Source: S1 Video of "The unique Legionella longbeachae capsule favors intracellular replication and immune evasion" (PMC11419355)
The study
The authors study a gene cluster of L. longbeachae predicted to encode a capsule, comparing wild-type bacteria with a capsule transporter mutant in culture, in human and mouse cells, in amoebae and in mice.

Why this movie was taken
It follows activity of the capsule transporter promoter during infection. Human THP-1 cells, differentiated with PMA into adherent macrophage-like cells, were infected with wild-type L. longbeachae at 10 bacteria per cell for 1 h, then washed. The bacteria carry a dual reporter plasmid: two copies of superfolder GFP with a degradation tag, each under the capsule transporter promoter (green), plus constitutive mKate2, which is not among the channels listed for this movie. Blue: nuclei (Hoechst). Red: cell membrane (CellMask Deep Red). Single merged panel, live imaging on an Opera Phenix confocal microscope, 40x. One frame per hour, from 2 to 23 h post-infection. No clock or scale bar is visible in the two frames seen.

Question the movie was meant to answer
Is the capsule transporter promoter active in the bacteria during infection of THP-1 cells, and if so when and where?

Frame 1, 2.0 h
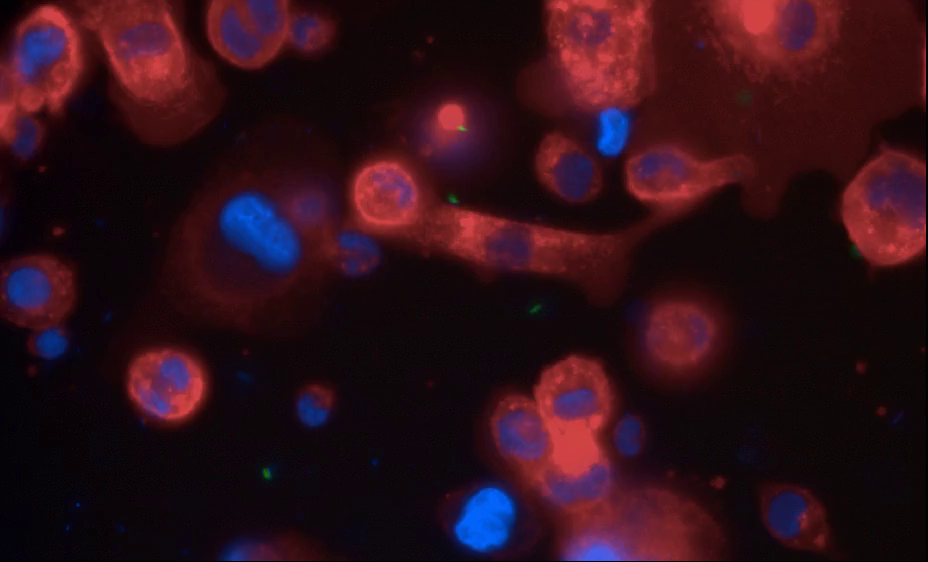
Human macrophage-like THP-1 cells are hosting *L. longbeachae*, a bacterium that, from other work, survives phagocytosis by injecting Dot/Icm effectors, remodels its phagosome into a replication vacuole, multiplies there and eventually leaves. The capsule transporter would export polysaccharide to the bacterial surface, where a coat could mask the bacterium from uptake and immune sensing but might also hinder close contact with the host. The reporter asks when in this cycle the bacteria switch the transporter promoter on. Because its GFP carries a degradation tag, the signal should follow recent promoter activity and fade once transcription stops.

At 2 h, infection is at an early stage: no macrophage holds a visible GFP-positive cluster. Only a few short rods show GFP, mostly in the spaces between macrophages or against a cell edge, so the promoter is active in some bacteria, probably carried over from the inoculum. A companion recording of this same field shows the constitutive mKate2, and only about a third of the mKate2-positive bacteria have clear GFP. One faint mKate2 rod without GFP lies in the spread cytoplasm below the large two-lobed nucleus, so at least one bacterium on or in a macrophage probably has the promoter off, though its weak signal limits this. The macrophages range from rounded to elongated and widely spread, most with intact-looking nuclei. A few bright nuclei with little CellMask around them may belong to damaged or dying cells.

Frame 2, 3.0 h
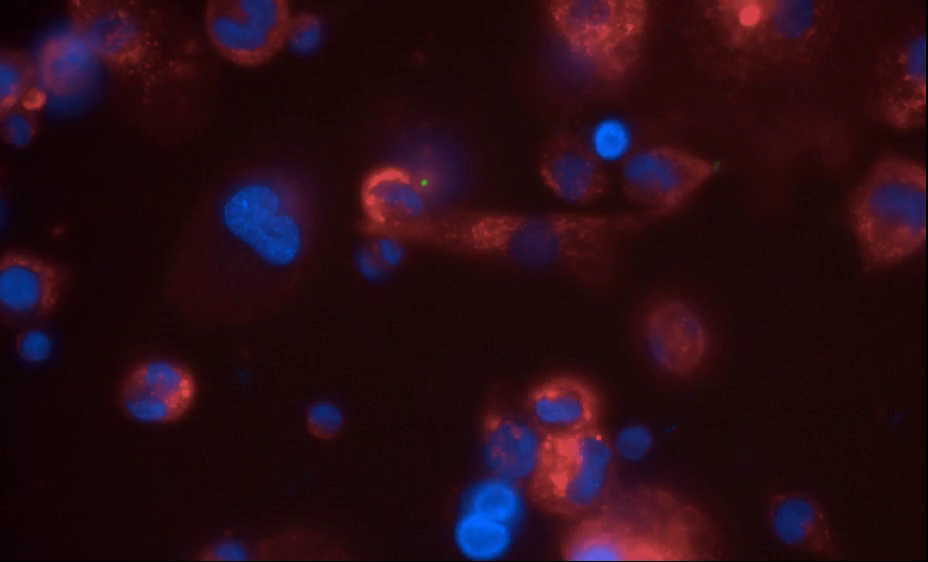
Promoter activity remains sparse and has not appeared in any cluster inside a macrophage. Of the GFP-positive rods seen at 2 h, most are gone. A compact GFP spot sits beside the rounded macrophage at the end of the long spindle cell, and a fainter one touches the tip of a neighbouring tapered cell. Neither is clearly inside a host cell. Promoter shutdown is not needed to explain the loss: in the companion recording, mKate2-positive bacteria between the cells have themselves become scarce, so drift, uptake or a focus change is the simpler cause. The bacterium at the tapered tip is bright in mKate2 but weak in GFP, so output differs between individuals. The mKate2 rod in the macrophage with the two-lobed nucleus is still there and still lacks GFP.

The macrophages are redistributing their membrane dye: CellMask weakens at the spread edges and becomes more granular near nuclei, probably through ordinary endocytosis. The bright, CellMask-poor nucleus near the tapered cell has become round and compact, and two such nuclei now sit together beside the lower cell group, consistent with dying cells, though infection need not be the cause.

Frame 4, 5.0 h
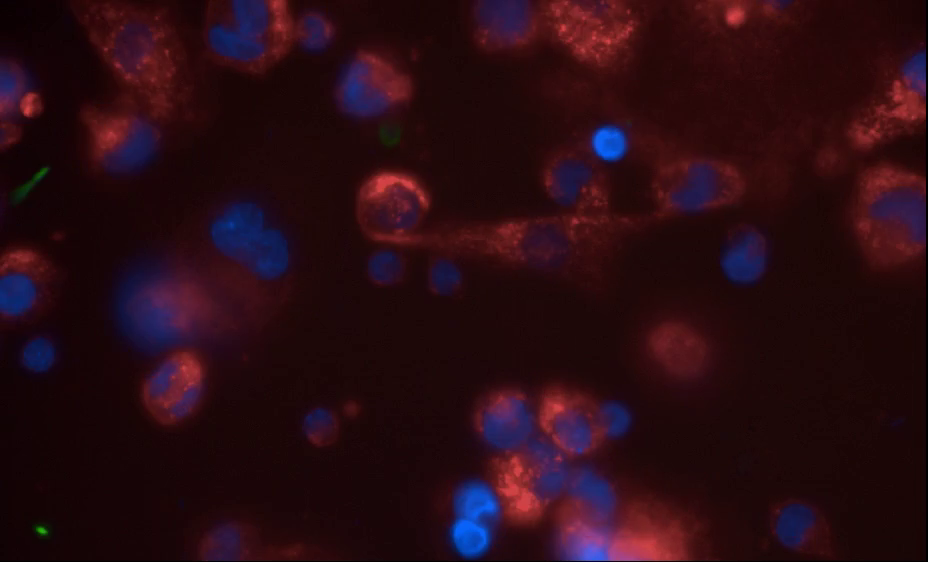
The capsule transporter promoter is still active in a few bacteria, but those seen clearly lie outside the macrophages, and no host cell holds a GFP-positive cluster. The GFP spots of 3 h are gone; a compact one now lies in open space, an elongated streak lies near cells at the field's edge, and a faint, defocused ring sits below a rounded cell. The streak is several times longer than a typical *Legionella* rod, so it may be a filamentous bacterium or one moving during exposure. This turnover is best explained by free bacteria drifting through the focal plane; flagellar swimming is unlikely, because the sequenced *L. longbeachae* genomes lack flagella (PMC2824747). In the companion recording, by contrast, the mKate2 rod in the macrophage with the two-lobed nucleus has stayed with that cell since 2 h and shows no GFP, which fits a quiet promoter early in a host-associated bacterium.

The macrophages remain motile: the tapered cell extended its tip and then pulled it in, the lower group rearranged, and loosely attached cells changed places. The bright, compact nuclei persist without an obvious increase in number, so widespread host death is not evident yet.

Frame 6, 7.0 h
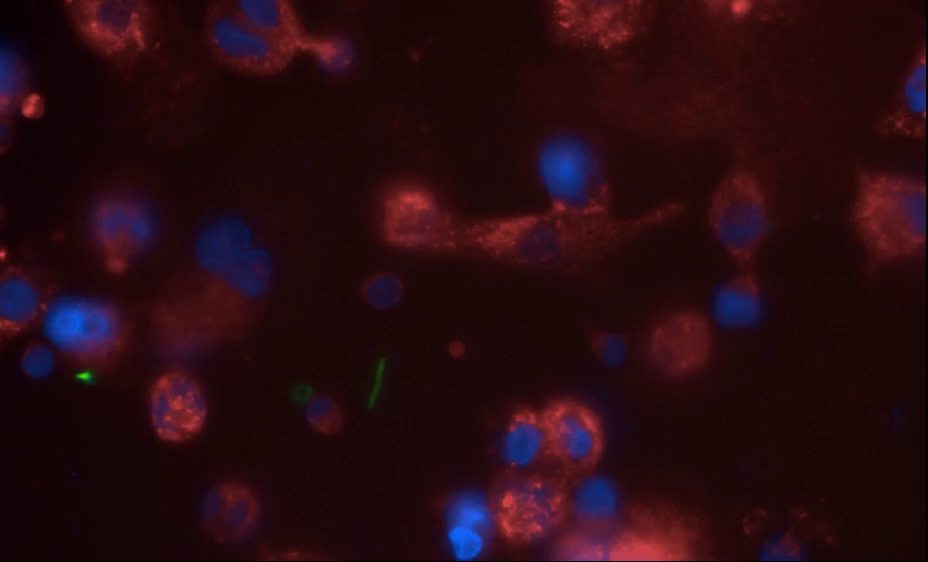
The capsule transporter promoter stays active in a few bacteria outside the macrophages, and no host cell yet contains a GFP-positive cluster. The GFP-positive bacteria are in new places at each hour, so most are probably drifting. A long, thin, straight GFP-positive form has now appeared at 5, 6 and 7 h, roughly as long as a host nucleus is wide. That recurrence makes a filamentous bacterium more likely than the motion blur I allowed earlier, though whether it is one individual is unclear. A compact GFP spot now lies just outside the cell with two bright nuclei and could be attached to it. In the companion recording an mKate2-positive, GFP-negative bacterium was already against that cell at 6 h, so the spot is probably a second, newly arrived one. The mKate2 rod in the macrophage with the two-lobed nucleus is barely detectable as that host dims, and its site has no GFP.

The macrophages keep remodelling: the rounded cell at the spindle's end has flattened against it, and the two-nucleus cell near the upper edge now has a process reaching its small neighbour. By contrast, the lower-right cell has given way to scattered CellMask-positive vesicles and a displaced nucleus, which suggests blebbing or death, but no infecting bacterium is visible.

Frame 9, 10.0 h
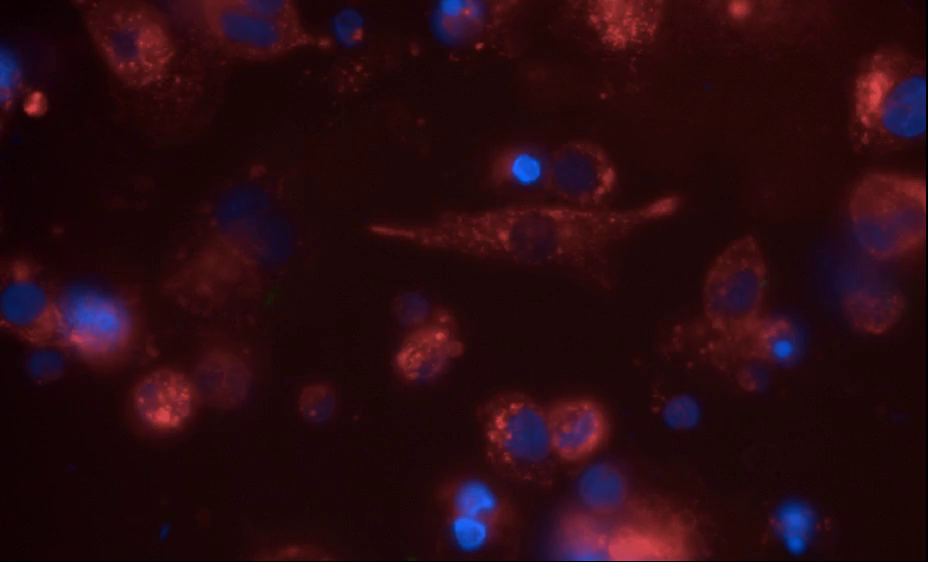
The capsule transporter promoter now gives its first sign of switching on in host-associated bacteria. A faint GFP trace has appeared beside the defocused two-lobed nucleus, at the site where the companion recording has shown an mKate2-positive, GFP-silent rod since 2 h. There the mKate2 signal widened from a thin rod into an elongated patch between 8 and 10 h while GFP was still absent or only just emerging. Multiplication had therefore probably begun before the promoter came on, although defocus adds to the spread. The long GFP-positive form was in open space at 8 h, slightly bent, which again favours a filament over motion blur, and only a short free rod was clear at 9 h.

Host death looks somewhat commoner than at 5 h. At the lower right, a cell that was blebbing at 7 h now has a fragmented nucleus, and another with scattered vesicles has gained a small, bright, probably pyknotic one. The compact nucleus above the spindle cell is probably the one bright since early on, back in focus. The rounded cell left the spindle between 8 and 9 h, uncovering its tapered process, so the two had not merged. A granular macrophage, perhaps the same cell, now touches a small CellMask-positive body, possibly to engulf it.

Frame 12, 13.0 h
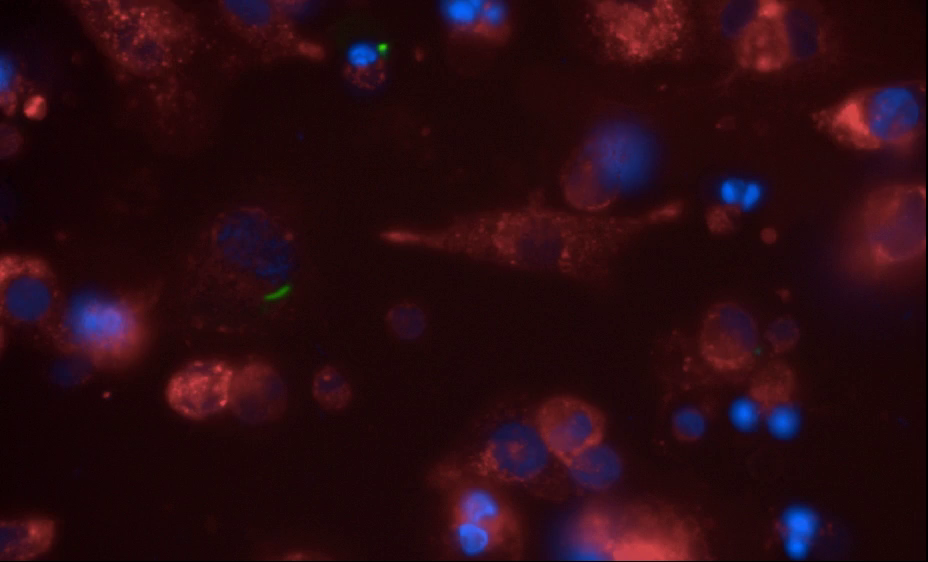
The capsule transporter promoter is switching on in a small group of bacteria associated with a macrophage. The GFP trace beside the two-lobed nucleus stayed in place, brightened through 11 and 12 h, and by 13 h is a bright, curved, longer form. In the companion recording the mKate2 area at this site grew several-fold from 10 to 13 h, while GFP went from a trace to about two-thirds of that area, so both bacterial growth and promoter output rose. The nucleus came into focus only at 13 h, after the GFP had begun to rise, so focus alone is unlikely to explain it. The form lies at the edge of this thinly spread cell's faint CellMask signal, and an mKate2-positive bacterium has kept company with this host since 2 h, so a vacuole is likely, although one focal plane cannot exclude attachment outside.

A second bright GFP spot appeared at 13 h against the small upper cell, whose nucleus condensed from 11 h, so this bacterium may be on or in a dying host. More compact nuclei have also come into view, including a pair beyond the spindle's tip, in keeping with continuing host death.

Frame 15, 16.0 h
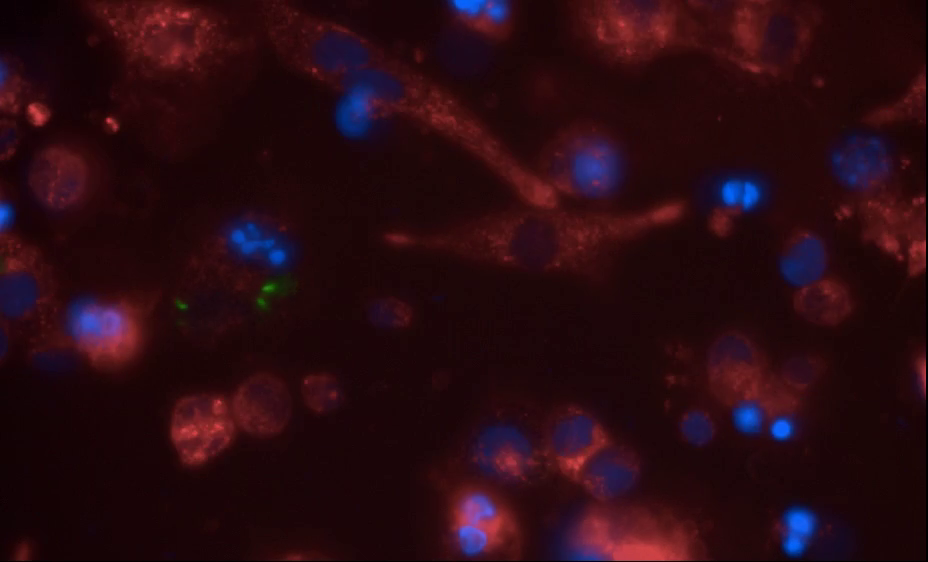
The capsule transporter promoter is active in only part of a growing group of bacteria on the dying macrophage. The curved GFP-positive form gained a small neighbour at 14 h and by 15 h had given way to short, separate spots in a faint haze. The companion mKate2 shows that these spots and haze belong to one packed, expanding group: GFP covered about two-thirds of it at 13 h, roughly a third at 15 h and two-fifths now. Many bacteria there are therefore GFP-dim, either because they have not yet switched on or because division and degradation diluted their GFP. A separate site across the cell brightened through 16 h, having appeared in GFP and mKate2 together at 14 h. These sites keep their places while free GFP-positive bacteria come and go hourly, which favours an intracellular location. They flank a CellMask-poor oval with faint Hoechst that has no detectable mKate2, so it is not a visible pocket of promoter-silent bacteria and is more likely a host remnant or an empty space.

The host's chromatin collapsed into bright clumps between 13 and 14 h, after GFP began rising, so promoter activity here coincides with late host decline.

An upper macrophage has stretched to the spindle cell, with a condensed nucleus, perhaps from the small dying cell, now against its body; contact alone does not show engulfment. That cell's GFP spot vanished by 14 h.

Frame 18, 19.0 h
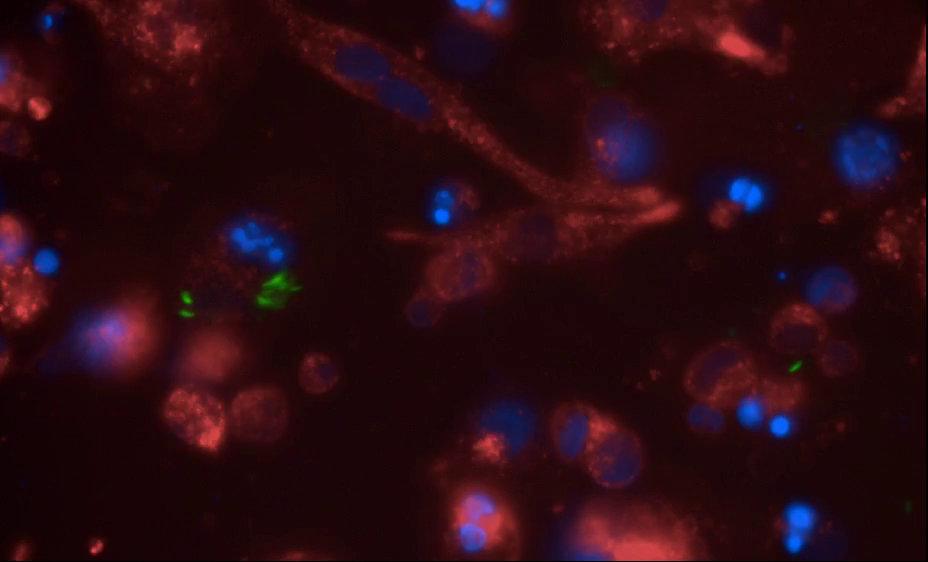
The bacteria on the dying macrophage keep the capsule transporter promoter active, and it is now on in most of the group. Beside the collapsed nucleus, a few short GFP spots filled out hour by hour into a packed, spiky cluster of rods, while the site across the cell resolved into two bright rods. The companion mKate2 shows that the cluster was already packed at 16 h and its area grew by less than half by 19 h, whereas GFP spread from about two-fifths of it to about four-fifths. Bacteria that had been dim therefore account for much of the apparent expansion, with division adding the rest. The host's clumped chromatin has barely changed, so it is probably already dead, and expression outlasts its collapse. Rods now project outward from the cluster, suggesting a ruptured vacuole or growth on the corpse. The oval between the sites remains without GFP.

Free GFP-positive rods still come and go, but no other macrophage has gained a lasting cluster, in GFP or in mKate2. The condensed nucleus beside the long upper macrophage moved away by 19 h, leaving that cell's two intact-looking nuclei, so it had not been engulfed. A fragmented nucleus below may be the same body.

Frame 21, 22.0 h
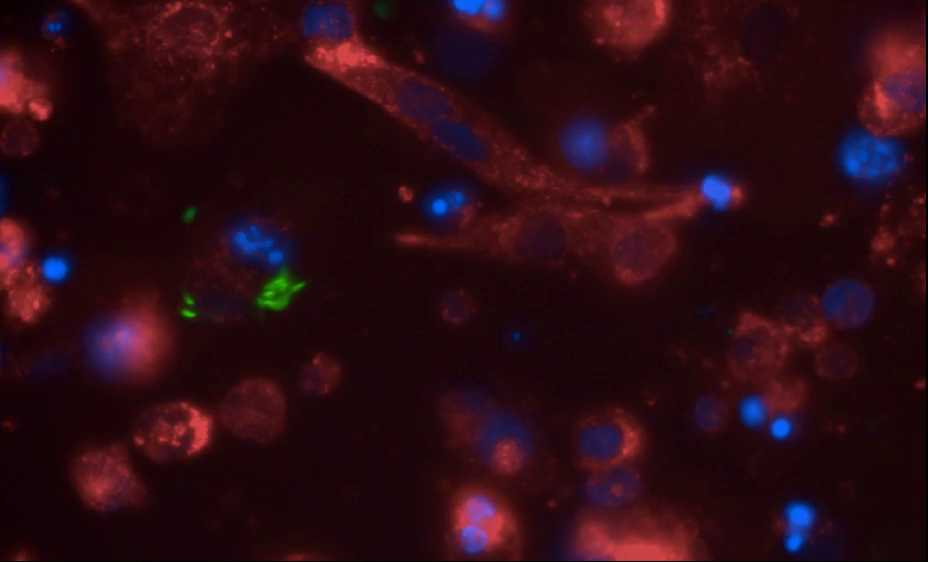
The bacteria on the dead macrophage keep transcribing from the capsule transporter promoter, and they are raising GFP faster than they multiply. From 19 to 22 h the cluster beside the collapsed nucleus gained about a quarter in area, in GFP and in companion mKate2 alike, but its total GFP rose by about four-fifths, with rods still jutting outward. Across the cell GFP shows the same two rods, and mKate2 grows only modestly there. Low growth alongside strong, short-lived GFP suggests promoter activity does not depend on rapid growth. In *L. pneumophila*, nutrient limitation is thought to drive the switch to a transmissive state; in broth *L. longbeachae* makes a weaker switch (PMC2824747), so a similar shift here is only a guess. The oval stays largely without GFP; a faint trace along its lower edge coincides with mKate2-positive bacteria whose promoter output is weak.

Single free GFP-positive bacteria still appear hourly in new places, including one just above the corpse at 22 h, though its origin is unknown. Living macrophages keep crawling; one that had been below the corpse has moved off, so no engulfment of it is seen. A condensed nucleus reached the long upper macrophage's tip at 21 h. At 22 h one body lies at the tip, a blurred one lies over its shaft, and the neighbouring pair has left its place, so dead nuclei are probably being pushed about rather than merging.

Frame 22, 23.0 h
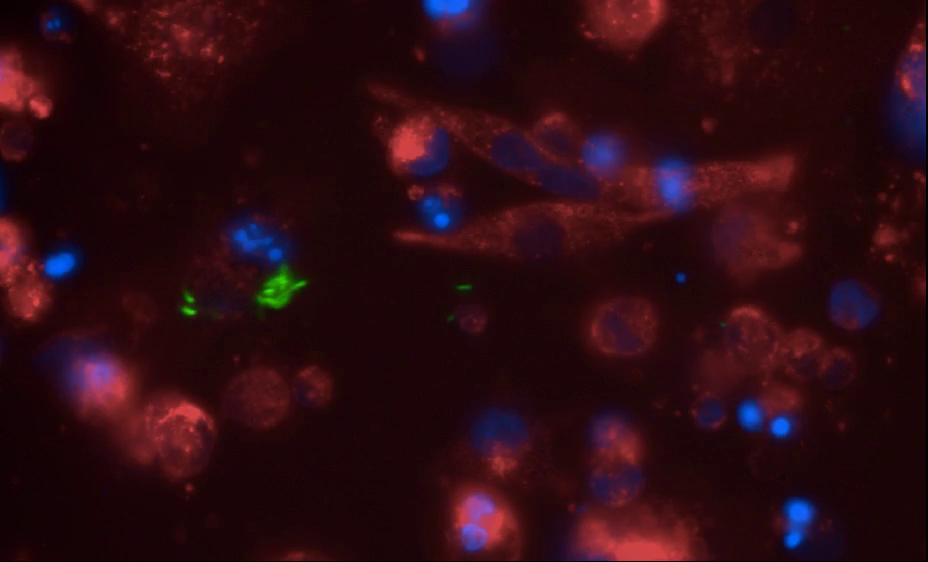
The bacteria on the dead macrophage are still transcribing from the capsule transporter promoter at the last time point. The cluster beside the collapsed nucleus is slightly larger and about a fifth brighter in total GFP, and the rods across the cell hold their places, so growth there remains slow. With short-lived GFP, this is sustained late expression, not a brief pulse. The oval between the sites remains largely GFP-free.

A free GFP-positive rod now lies near a small CellMask-positive body, while the one above the corpse has gone. A tiny GFP spot persists against a lower-right macrophage; it is bright in the companion mKate2 but weak in GFP, so this attached bacterium is expressing little. No second cluster has formed in either reporter. In view, strong sustained promoter activity is therefore late and confined to one dead host.

The long upper macrophage has crawled forward across the spindle cell with a broad, blunt front and a retracting tail, its two nuclei travelling together, consistent with one motile binucleate cell. Two condensed nuclei now overlap its body, out of focus, so they probably lie above the cell; engulfment is not shown.

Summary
*L. longbeachae* infects macrophages by surviving uptake and, from other work, multiplying in a vacuole built by Dot/Icm effectors. Its capsule transporter would export surface polysaccharide; the degradation-tagged GFP reports recent promoter activity. From 2 to about 9 h, GFP marked only a few bacteria, clearly seen ones outside macrophages and in new places each hour, including a probably filamentous form at 5–8 h. These bacteria probably drift, since the species lacks flagella (PMC2824747). A companion recording of the same field adds the constitutive mKate2: a GFP-silent rod sat with a thinly spread macrophage with a two-lobed nucleus from 2 h and seemed to be multiplying by 8–10 h. GFP emerged there at 10 h and was bright by 13 h. The host chromatin collapsed between 13 and 14 h. The bacteria formed a packed cluster in which GFP covered about a third at 15 h but four-fifths by 19 h. A second site across the cell appeared at 14 h. Growth then slowed, while GFP more than doubled from 19 to 23 h. Elsewhere, living macrophages kept crawling while other nuclei condensed, mostly with no visible link to GFP-positive bacteria.

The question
Yes, the promoter is active during infection: in scattered free bacteria from 2 h, and in a sustained, host-associated group from about 10 h, in most of its bacteria by 19 h and still rising at 23 h. In this host an early GFP-off phase is supported, because mKate2 shows a bacterium there before GFP, though it is faint. The signal reports the promoter: in the triple-stop control recordings an mKate2 cluster of similar or larger size grows in a macrophage with almost no GFP. A bacterium staying with the host since 2 h favours an intracellular origin, but a single focal plane cannot exclude attachment outside, and later rods may be exposed. Only one host shows this, so how general the timing is remains open.

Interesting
1. GFP rose before the host chromatin collapsed and probably after multiplication began. The promoter may respond to the replication cycle or vacuole rather than to host death. Single mKate2-positive bacteria that stayed against other cells for hours without multiplying had little or no GFP, so time alone is not enough. The order is clear in this cell, but it is one case. Test: image many infected cells with mKate2 and a membrane-permeability dye, aligning traces to growth and to host death.

2. GFP per bacterium kept rising for hours after collapse, while growth slowed. Bacteria may assemble capsule before leaving the host, as in a transmissive state, although *L. longbeachae* shows a weaker switch than *L. pneumophila* in broth (PMC2824747). The rise is clear; the purpose is a guess. Test: stain capsule and transmissive markers on the same bacteria, and measure GFP decay after blocking transcription to confirm it is short-lived.

3. Bacteria in one host were not synchronous. At 15 h most mKate2-positive area in the cluster was GFP-dim, and rods along the lower edge of the neighbouring oval stayed weak to the end. They may switch on at different times or dilute GFP by dividing; depth in the cluster could add to it. The oval itself lacks mKate2, so it is probably not a pocket of silent bacteria. Test: confocal stacks of both reporters at shorter intervals, following single lineages.

